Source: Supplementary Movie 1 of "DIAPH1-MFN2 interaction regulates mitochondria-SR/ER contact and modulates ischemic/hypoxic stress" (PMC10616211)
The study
The authors use cardiomyocytes differentiated from human induced pluripotent stem cells (HiPSC-CMs), along with other cells and mouse hearts, to test what the actin-regulating formin DIAPH1 does at contacts between mitochondria and the sarco/endoplasmic reticulum, at baseline and under hypoxia/reoxygenation.

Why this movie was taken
It is part of the basic check of the differentiated cells before the experiments. HiPSCs were grown on Matrigel to full confluency (day 0), then differentiated with a commercial cardiomyocyte kit; this culture is at day 24. It is a single phase-contrast view, 10x objective, Olympus CK-2 microscope. No fluorescent marker or stain is described, so the yellow and purple tints should not be read as reporters. The paper does not say whether these cells carry control shRNA, DIAPH1 shRNA or neither, and no treatment is stated for the movie. No scale bar or clock is visible in the first and last frames; the frame interval and duration are not given.

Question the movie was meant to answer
What does the differentiated culture look like, and does anything in it move over time; if so, where, how and with what timing?

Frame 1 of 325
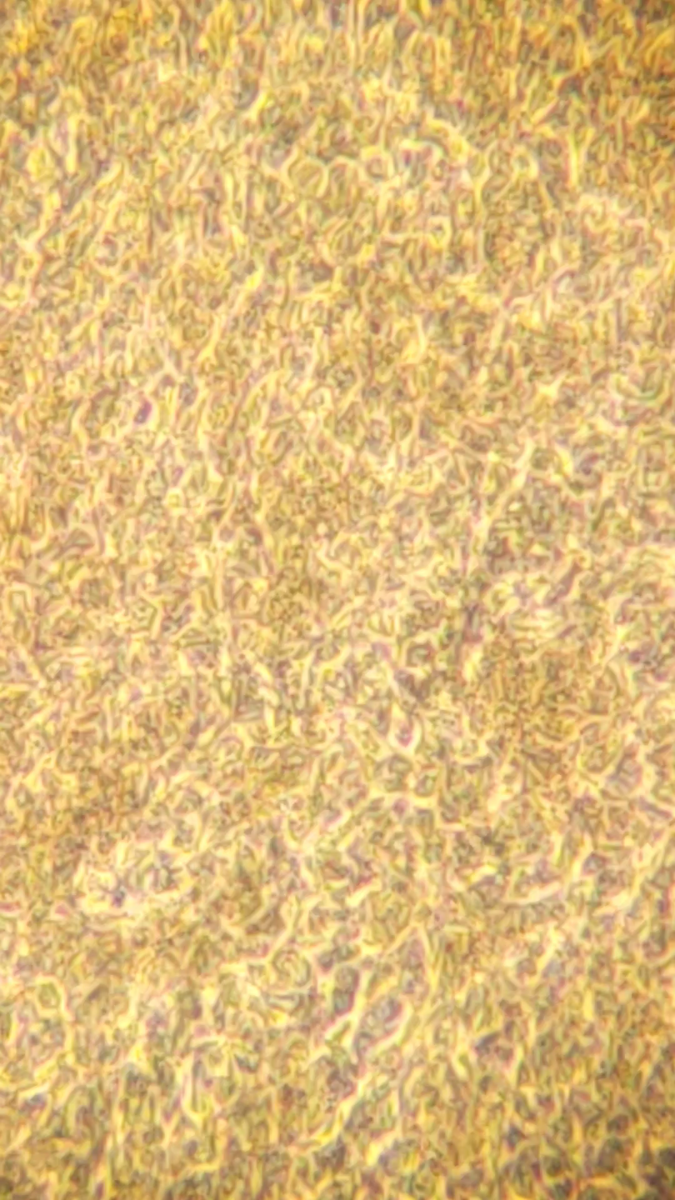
The culture is a dense sheet of human iPSC-derived cells, 24 days after a confluent monolayer was directed toward cardiomyocytes. Tightly packed cells cover the whole field with no open substrate, their phase-bright borders weaving around darker bodies. Many are elongated and run in locally shared directions, while others are compact or rounded, and in places they seem to overlap in more than one layer. Shape alone cannot say which are cardiomyocytes and which are stromal or undifferentiated cells, and sarcomeres cannot be resolved at this magnification.

From other work, iPSC-cardiomyocytes of this age usually fire spontaneously: membrane depolarisation opens L-type calcium channels, the sarcoplasmic reticulum adds calcium, and myosin pulls on actin until calcium is pumped away. Gap junctions pass the excitation on, so neighbours shorten almost together, and mitochondria beside the reticulum supply the ATP. Those contacts are where the study examines DIAPH1, but this unstained view cannot show them.

The movie tests something more basic, whether the sheet moves as working heart muscle would. One frame cannot reveal whether the cells are resting or shortening. Rhythmic, recoiling displacement shared by neighbours would indicate beating; uniform shift of the whole field would suggest stage or camera movement.

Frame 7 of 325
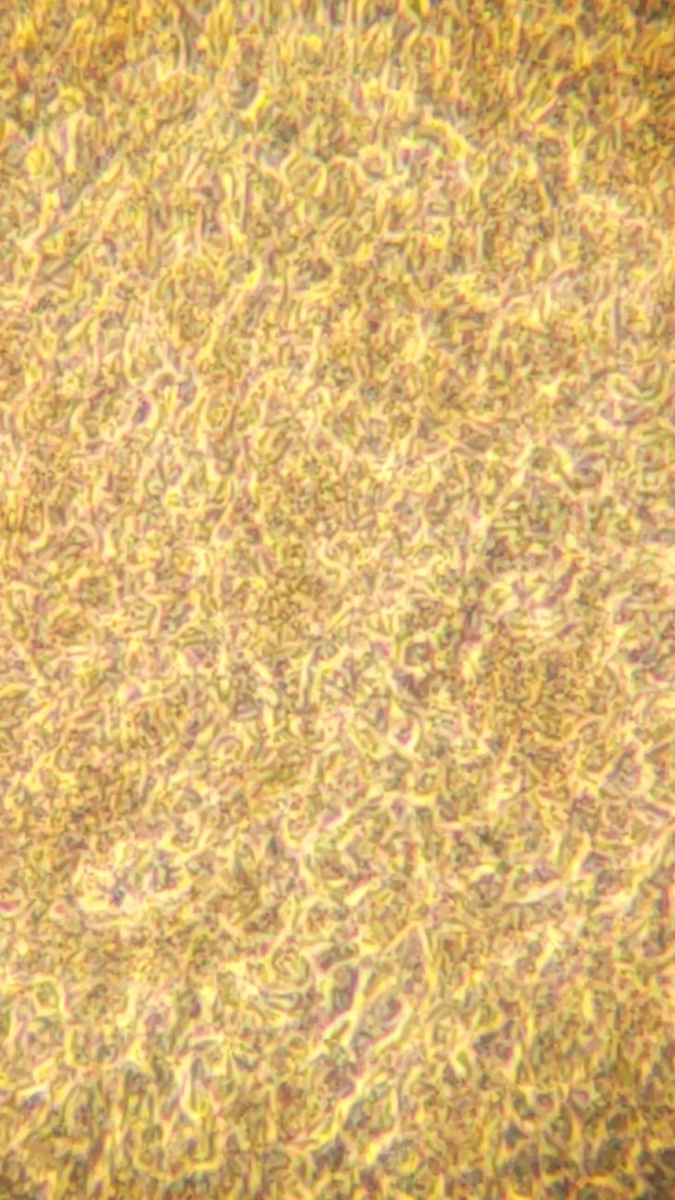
The sheet is already moving, although very little over these six frame steps. Cells across the whole field, including the compact rounded cells, the dark body beside a bright border and the bright-rimmed cluster, drift together toward the upper edge by about a twentieth of a rounded cell's width. They slow to a stop near frame 5 and have begun to move back by frame 7. The change in fine grain near the end is video compression rather than contraction.

A slow, shared reversal is what a coupled sheet would show at one end of a beat, but it does not say which end. In cardiomyocytes, known from other work, cells are slowest both at peak shortening, when calcium has been driving cross-bridges, and at full relaxation, when SERCA and sodium-calcium exchange have cleared it and troponin-tropomyosin blocks most myosin binding. So short and small a movement could also be a nudge of the stage. Larger displacement that recoils, and differs between neighbouring regions, would favour contraction.

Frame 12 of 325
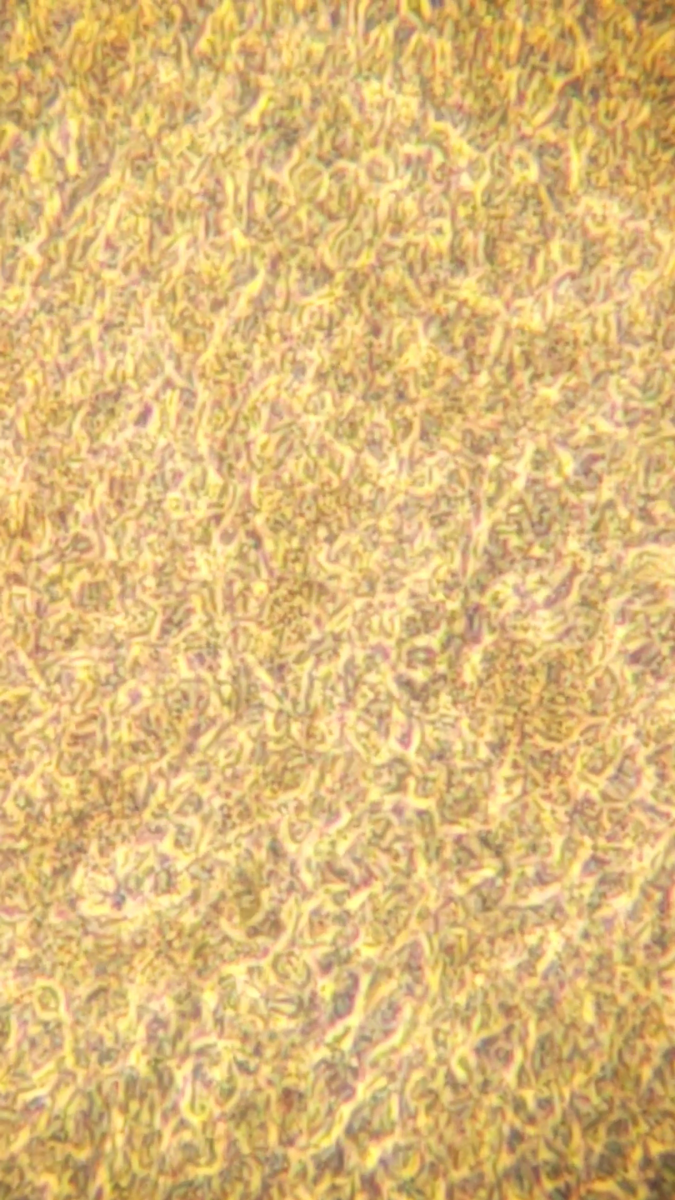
The sheet now slides toward the lower edge of the field as a linked tissue. The rounded cells, elongated cells, dark body and bright-rimmed cluster all shift the same way between frames 7 and 12, by about a tenth of a rounded cell's width, gaining speed from the standstill near frame 5. Grey areas between elongated cells and beside the dark body also broaden as the cells move, so contrast and displacement change together.

That pairing probably means that cells change height or tilt as well as position. Cell volume is nearly conserved, so a cardiomyocyte that shortens must thicken and one that lengthens must flatten. Either would alter phase contrast. Junctions, known from other work to carry tension between cardiomyocytes, could pass the movement to cells that generate no force. The direction alone cannot say whether these cells are being pulled by contraction or are springing back from it. Recoil, or a repeat at the same sites, would favour beating over a stage shift.

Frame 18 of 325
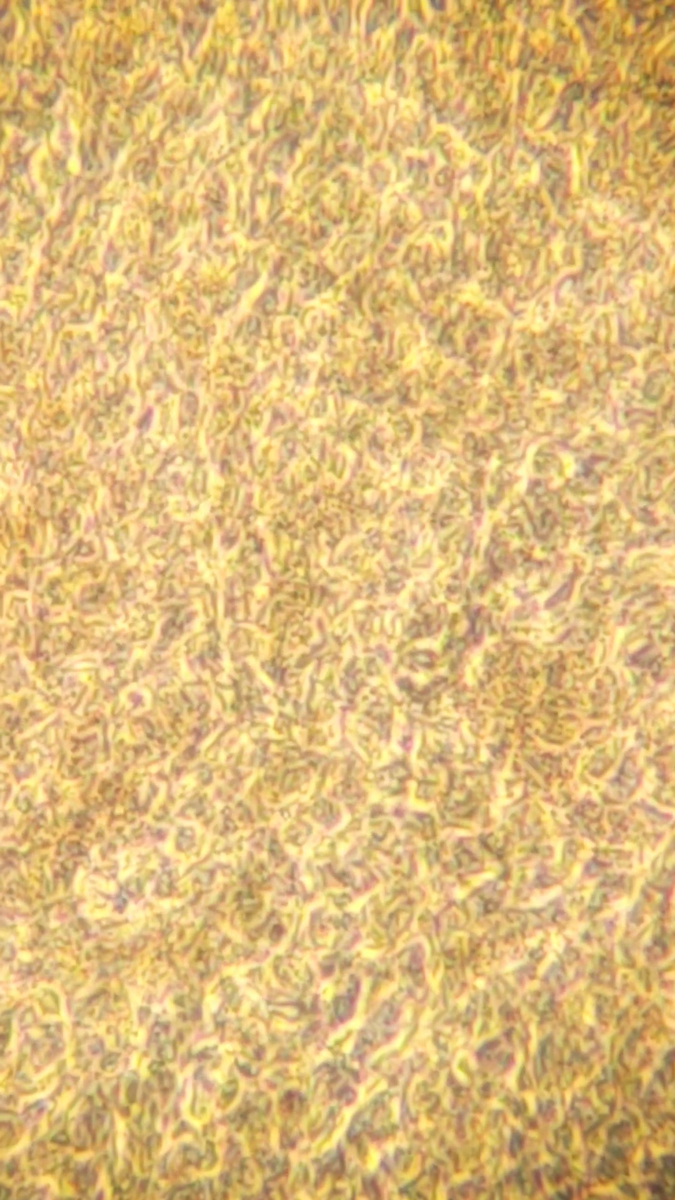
The sheet travels on toward the lower edge and reaches the far end of its excursion near frame 18, roughly a sixth of a rounded cell's width from where it turned near frame 5. The dark body narrows as it moves, the bright process near it looks straighter and thicker, and several rounded cells in the upper sheet lose their outlines from about frame 14. The lower bright-rimmed cluster moves just as far, and a cell beside it becomes rounder in outline.

Connected cells moving together while their shapes and outlines change is what mechanical coupling predicts. In cardiac sheets, known from other work, adherens junctions and desmosomes carry the force of each shortening cell to its neighbours. The rounded cells are probably tilting or moving through the focal plane as the tissue around them changes thickness. A shift of the stage could explain the shared direction but not readily the altered cell shapes; a change of focus could add to them. With the frame interval unknown, the speed cannot be given in real units.

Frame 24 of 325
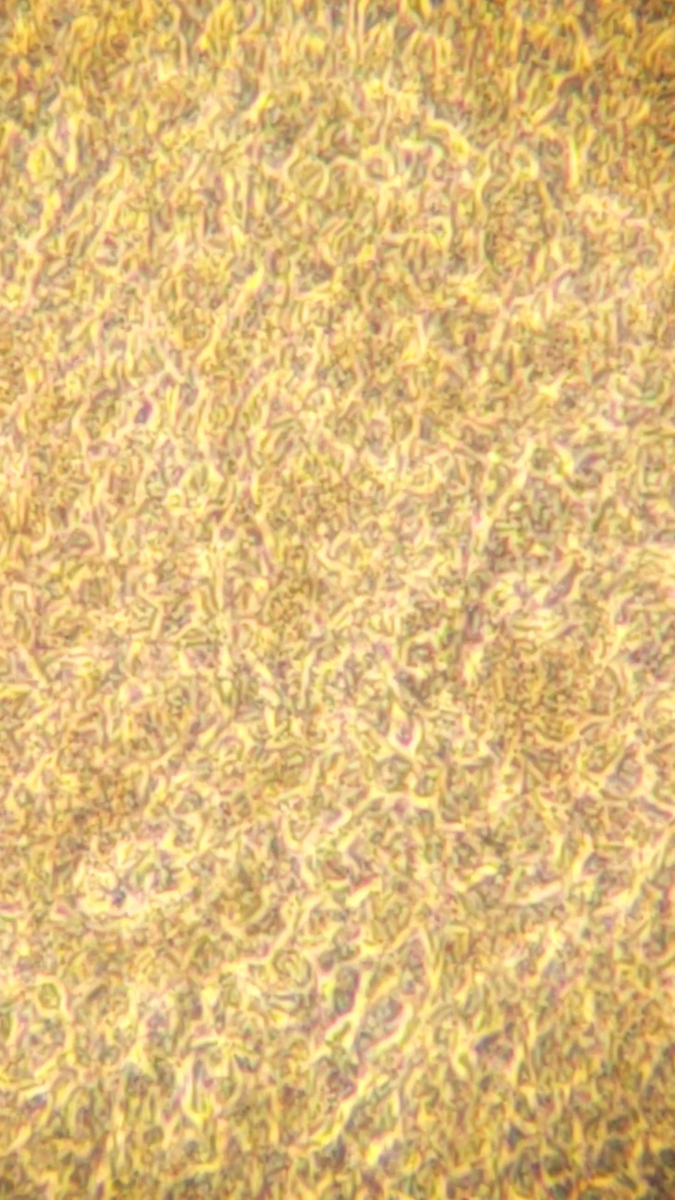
The sheet recoils. From the turning point near frame 18 the dark body, bright process, rounded cells and bright-rimmed cluster all move back toward the upper edge and by frame 24 are almost where they were at frame 1. The rounded cells regain their outlines by about frame 23 and the process bends and thins again, so shape recovers along with position.

Out-and-back movement with restored shape points to elastic tissue driven by contraction. In cardiomyocytes, known from other work, titin, matrix and stretched neighbours return cells to length once cross-bridges release. The return is quicker than the journey out: most of the distance is recovered in six frames, against about 13 frames outward. In single iPSC-cardiomyocytes analysed by video, contraction generally takes less time than relaxation [PMC3984432], so the quick stroke could be the contraction and the slow one the relaxation. That is a weak inference, because cells here may be towed by force made elsewhere. A second cycle would show whether the movement is rhythmic.

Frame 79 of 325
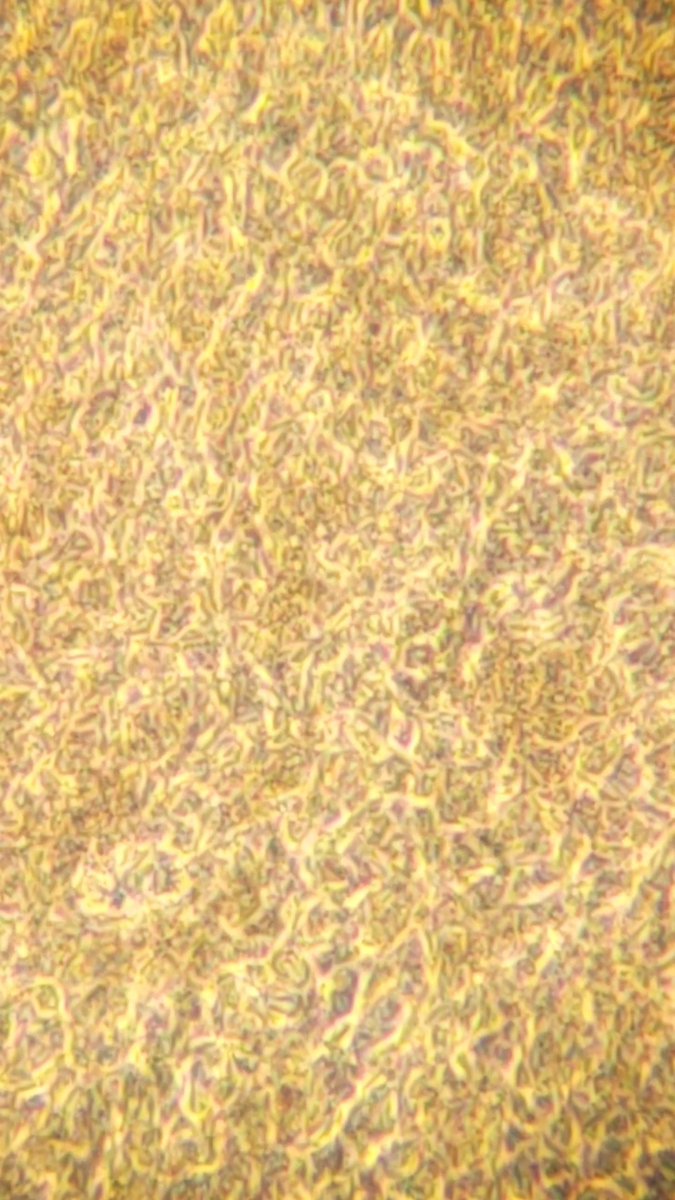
The sheet is beating. Two more full excursions occur between frames 24 and 79, with the cells farthest toward the lower edge near frames 41 and 63 and farthest toward the upper edge near 28, 51 and 74. The rounded cells lose their outlines during each lower excursion (about frames 36 to 45 and 59 to 68) and regain them after, and the bright-rimmed cluster swings with them.

Cells near one side margin in the middle of the field move less than half as far as those on the opposite side. This gradient is a shear of the tissue that a sliding or turning stage would not produce, so contraction is the better explanation.

The cycle takes about 23 frames and is a smooth wave with brief turning points, without a long rest. The stroke toward the upper edge takes about 10 frames and the return about 13, which leans toward the quick stroke being contraction, though passively towed cells would keep the same timing. At frame 79 the cells sit close to their frame 24 positions but are heading toward the lower edge, so the movement is elastic and has left no visible remodelling.

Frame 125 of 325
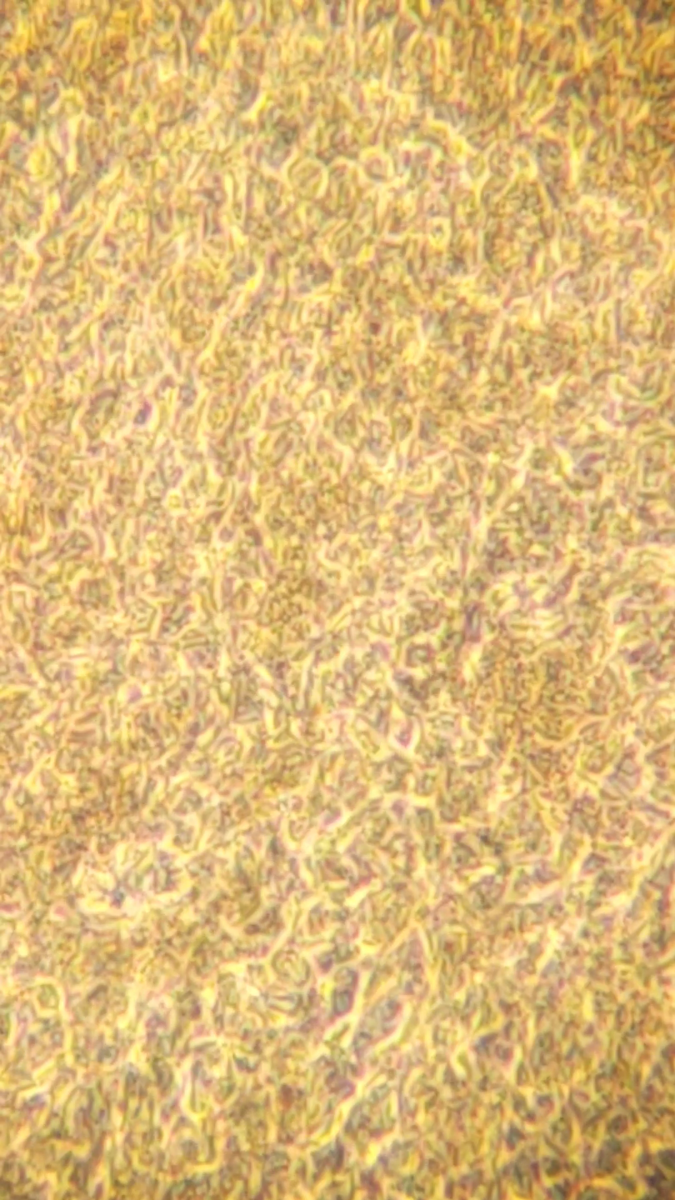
The sheet beats repeatably, with two further cycles between frames 79 and 125. The cells turn at the lower end of their excursion near frames 87 and 110 and at the upper end near 97 and 120. The rounded cells lose their outlines from about 82 to 92 and again from 106 to 115, while the dark body narrows and shifts and the bright process looks straighter and thicker.

The motion spends about equal time on either side of its midpoint, so time alone does not identify systole. In cardiomyocytes, known from other work, calcium entry and reticulum release let cross-bridges shorten the cells, then SERCA and sodium-calcium exchange clear the calcium. Here the quicker stroke, toward the upper edge, is the more likely contraction.

Upper cells, side margin and bright-rimmed cluster turn within about a frame of one another, as expected if gap junctions couple them, although towing through shared junctions and matrix would look similar. Frames 79 and 125 nearly match, so beating has caused no visible slippage. The rate in seconds remains unknown.

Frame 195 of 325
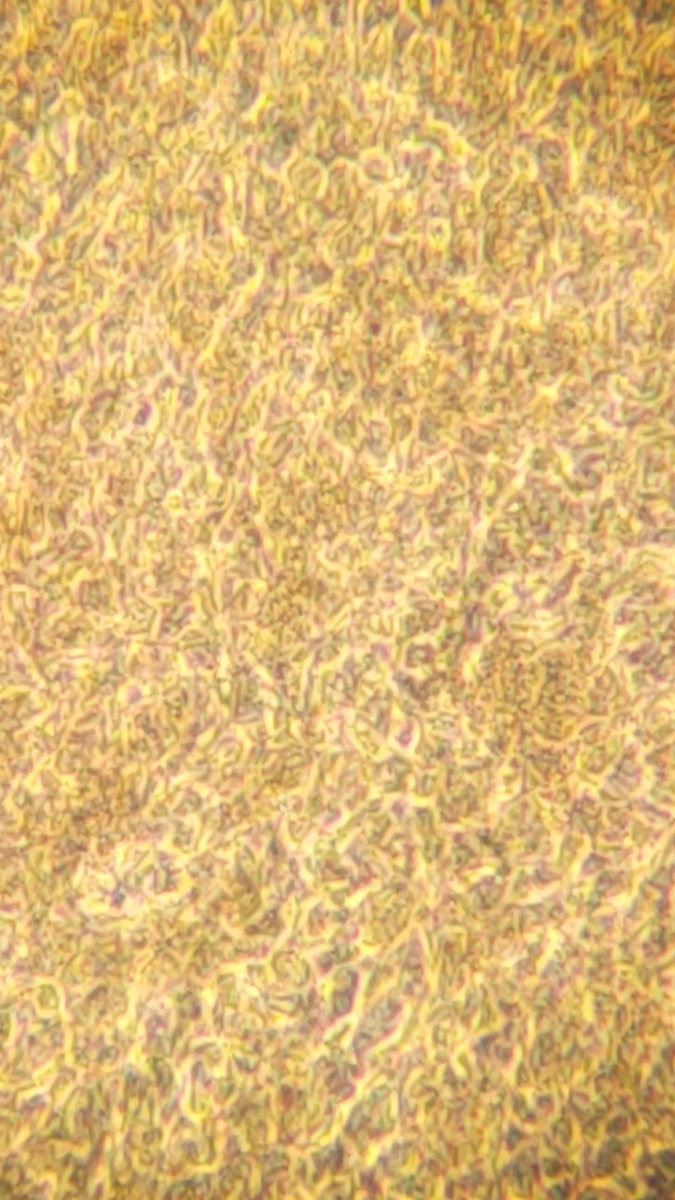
The sheet holds a steady spontaneous rhythm with little beat-to-beat change in strength. Three cycles pass, with the cells farthest toward the lower edge near frames 133, 156 and 180, and the average excursion varies by only about a tenth. In the last, the rounded cells lose their outlines by about frame 175 and regain them by 186. The dark body narrows and moves toward the lower edge and back, while the bright process thickens and then thins.

In iPSC-cardiomyocytes, known from other work, weak inward-rectifier current and the pacemaker current let cells depolarise without a nerve [PMC6990378], and calcium cycling contributes. Steady excursions suggest that calcium entry and removal balance over each beat and that ATP supply is adequate, though neither is measured here.

The stroke toward the upper edge remains quicker than the stroke toward the lower edge in every beat, so the asymmetry belongs to the tissue's cycle and is not a sampling accident. Frames 125 and 195 nearly match, so the architecture shows no visible slippage or detachment. Whether the upper cells pull or are towed remains unresolved.

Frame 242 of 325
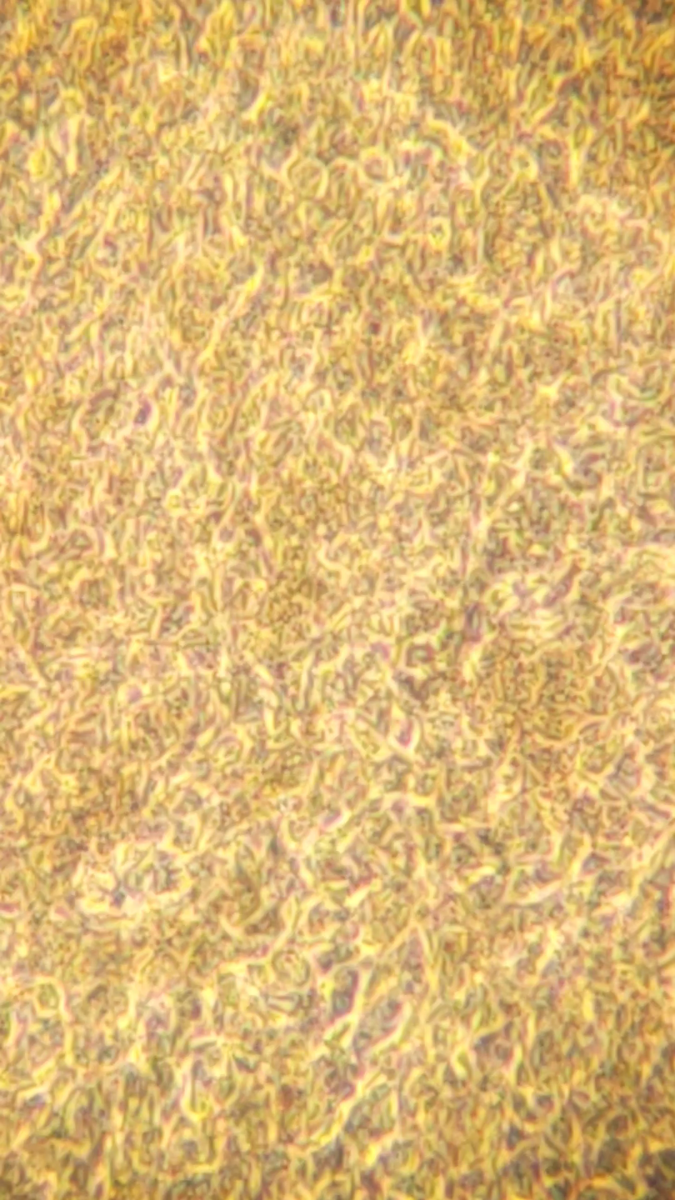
The sheet completes two more full beats, turning at the lower end of its excursion near frames 203 and 227 and at the upper end near 213 and 238. The rounded cells lose their outlines from about 199 to 208 and again from 222 to 232, while the bright process thickens, shifts toward the lower edge and returns. The spacing is still about 23 frames, with no sign of the rhythm drifting.

The cells do not rest between beats. They slow at the upper turning point, and by frame 242 they are already moving out again. In cardiomyocytes, known from other work, a long action potential keeps sodium channels inactivated for most of the twitch, so beats cannot fuse into a sustained contraction. The slow stroke also gives SERCA time to refill the reticulum if, as its speed suggests, it is relaxation. Calcium is not measured.

Frames 195 and 242 nearly match, and the bright-rimmed cluster continues to swing as far as the upper cells. The tissue is therefore cycling without visible fatigue or remodelling.

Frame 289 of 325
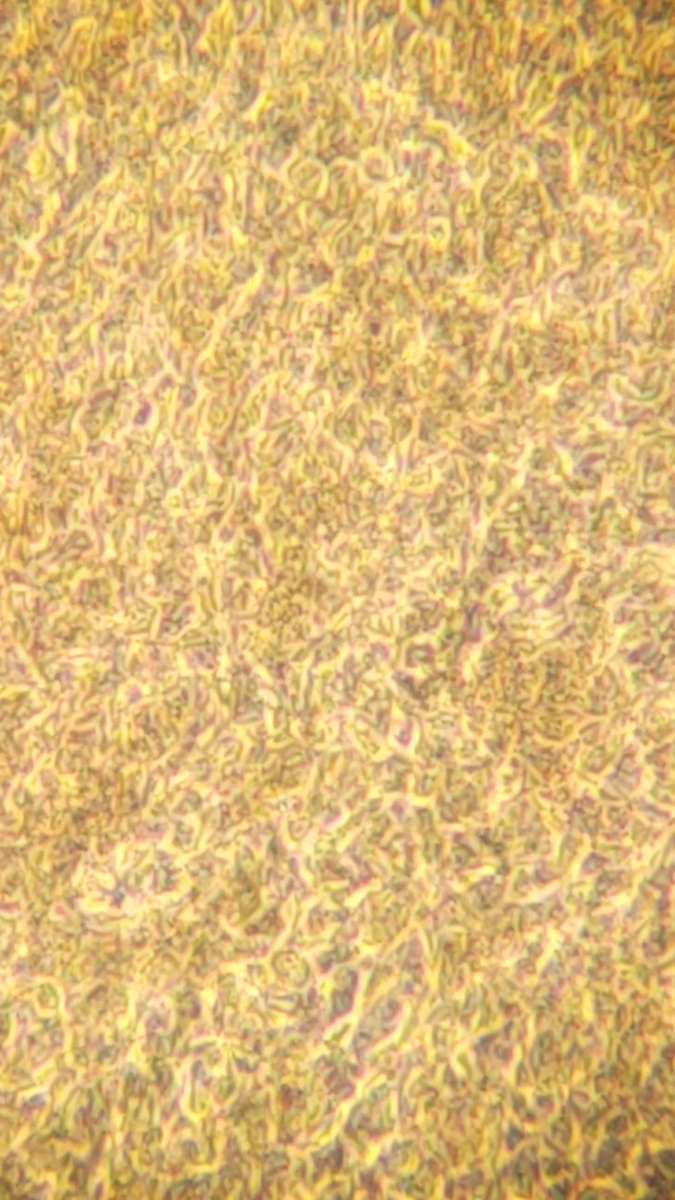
The sheet keeps its rhythm through two more beats, which points to coordinated pacing rather than scattered, independent twitches. The cells turn at the lower end of their excursion near frames 250 and 273. In the later beat the rounded outlines fade from about 269 and return by 280 as the dark body moves toward the lower edge and back. Successive beats remain 23 to 24 frames apart.

Regions across the field turn within about a frame of one another. In coupled iPSC-cardiomyocytes, known from other work, the fastest-depolarising cells entrain slower neighbours through gap junctions, and this probably happens here. In other iPSC-cardiomyocyte sheets, excitation spread from one region while contraction began at several sites [PMC7511828], so near-simultaneous motion cannot locate a pacemaker or a conduction direction.

The rounded outlines are lost for about 10 of the 23 frames, but the cells keep moving during that time, so this does not measure how long they stay contracted. Frames 242 and 289 nearly match, as expected if junctions and matrix carry each load elastically without lasting slippage.

